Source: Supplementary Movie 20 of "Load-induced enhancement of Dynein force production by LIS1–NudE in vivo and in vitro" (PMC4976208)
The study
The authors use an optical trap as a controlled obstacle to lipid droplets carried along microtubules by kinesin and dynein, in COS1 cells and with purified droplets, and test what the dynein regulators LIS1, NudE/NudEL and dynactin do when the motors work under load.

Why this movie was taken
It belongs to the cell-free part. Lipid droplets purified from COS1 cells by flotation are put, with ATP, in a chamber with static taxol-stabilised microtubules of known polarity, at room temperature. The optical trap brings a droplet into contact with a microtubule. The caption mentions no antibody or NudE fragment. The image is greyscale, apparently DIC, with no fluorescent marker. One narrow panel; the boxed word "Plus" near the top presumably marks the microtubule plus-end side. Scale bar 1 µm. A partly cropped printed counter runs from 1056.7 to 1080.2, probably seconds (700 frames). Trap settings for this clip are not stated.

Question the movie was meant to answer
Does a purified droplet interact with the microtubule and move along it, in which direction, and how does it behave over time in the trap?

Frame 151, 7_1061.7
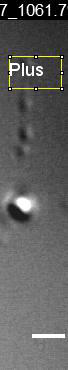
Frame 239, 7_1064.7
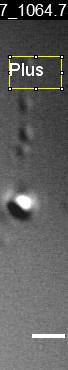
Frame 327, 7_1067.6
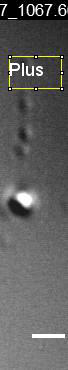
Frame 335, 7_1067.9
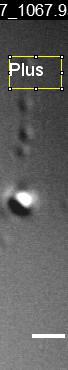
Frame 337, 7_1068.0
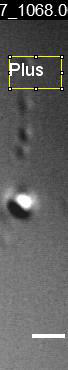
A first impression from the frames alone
The droplet loses only about a fifth of its advance in one slip, then climbs on past the distance of its first full detachment. Seen: the first run ends about 0.17 µm from rest with a complete return within one frame interval. The second run reaches about 0.32 µm, slips about 0.07 µm at 1068.0, sits still until about 1068.5, then climbs to 0.37 µm without a full return. Known: a fully freed droplet in a trap should recoil to the centre well within 0.1 s, and kinesin teams can slip without returning to centre. Inference: at least two attachments shared the load, one let go and another held or rebound, so the number of engaged motors probably differed between the two runs of one droplet.

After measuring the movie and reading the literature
Trapped droplet slips partway, then pulls free
One purified fat droplet pulling along a microtubule against a laser trap once slipped back about a fifth of its advance, held on and later pulled free; partial slips of this kind are already visible in the source paper's own force traces.

What cannot be tested comes first. There is no calibrated force trace of this event, no record of where the trap was after frame 105, and no single-motor control movie. The cause is therefore inferred; only the motion is seen.

The motion is real. In one droplet with two engagements there was one full return and one clear partial slip. Tracked against beads that hold still to about 2 nm, the first pull reached 182 nm and was back at rest within one 67 ms interval. The second reached 333 nm, dropped 74 nm (22%) between frames 335 and 337, sat at 260 nm for about half a second, climbed at 38 nm/s to 375 nm and then left the trap at about 390 nm/s. Both halves of the DIC image and both row sets agree. The title misleads on one point: the first run's peak was passed long before the slip and never lost again.

The likeliest cause is a motor team in which part of the grip failed and the rest held. One motor slipping and re-catching remains possible; kinesin-1 does this over shorter distances. A change in motor number between the two runs is unsupported, with one run of each. Two results weaken the case. The ratio of sideways to forward displacement varied, so a fixed trap is not proved. And Movie 19, the only testable companion, shows 8 full returns and 14 partial drops, but its frames are 0.34 s apart and the droplet can re-climb 85 nm in that time; only 4 of 14 stop too high for a missed full return. Movie 18 has no stall.

The motor's identity is also unsafe. The clip is stamped Plus, yet Supplementary Fig. 4f prints it, with matching clock stamps, as an escape towards the minus end. Methods say beads mark the minus end, and this droplet walks towards beads. Dynein may be the motor. That is a labelling conflict, not a biological finding.

Partial slips are ordinary here. Fig. 5b shows a plus-end droplet falling from about 6 to 3.5 pN and climbing to about 8 pN; Supplementary Fig. 4b, c and e show more. The authors already infer several motors per droplet, and score only near-complete falls as detachments. Among outside papers opened, PMC13384491 defines the same slip in kinesin teams. What remains is one well-measured example of known behaviour.

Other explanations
1. One motor slips and re-catches, no load sharing (0.2). For: kinesin-1 does slip and re-engage. Against: those backslips become exponentially rarer over 8-32 nm, while this drop is 74 nm; linker relaxation could account for some of it.
2. Full release and rebinding before the trap centre, within 67 ms (0.07). For: fast rebinding is the caption's theme, and Movie 19 re-climbs 30-85 nm in 0.34 s. Against: trap recoil takes about a millisecond (inference), a full return and re-climb to 260 nm in 67 ms would need several µm/s against 300 nm/s observed, and after run 1 the droplet stayed at rest for about 3 s.
3. Trap moved (0.06). For: the trap is steerable and invisible, cannot be checked after f105, and the sideways ratio varies. Against: beads fixed, rest position unchanged around run 1; a bound droplet should shift only by compliance.
4. Frame or tracking artefact (under 0.01): both lobes and both row sets agree, and the new level lasts 9 kept frames.
5. Opposing motors (0.01-0.02): a one-interval jump and static dwell show no active reverse motion.

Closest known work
PMC4976208 (source, opened): same preparation and the same kind of partial drop in force traces; differs only in not discussing this event.
PMC13384491 (opened by passages, eLife 2026): nearest outside paper. Defines a slip as an abrupt loss of more than 2 pN followed by motility without return to the trap centre, seen with beads carried by kinesin teams, citing Jamison 2012, Furuta 2013 and Elshenawy 2019. Differs: known motor numbers, calibrated force, beads.
PMC7732724 (opened by passages): single kinesin-1 backslips of 8-32 nm with re-engagement, so slipping alone does not prove a second motor.
PMC4674899, PMC13507173, PMC5954897: search abstracts only, not opened.
Left as new: nothing of biological weight; only one measured example and the polarity label conflict.

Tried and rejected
Frame artefact (even/odd rows, two lobes): rejected. Stage drift (bead correlation): rejected. First Movie 19 count (15 partial): narrowed after testing persistence, threshold and re-climb to 4 of 14 clear cases. Sideways ratio as proof of a fixed trap: came out variable, so it fails as proof. Force from distance: no stiffness is stated for this clip and the Methods value of about 6 pN per 100 nm would be far outside the linear range; not used. Matching the clip to the escape tracks of Fig. 4b,c to settle polarity: no visible match. Kinesin from the Plus stamp: rejected as unsafe. Motor-number change between runs: not testable with n=1 each.

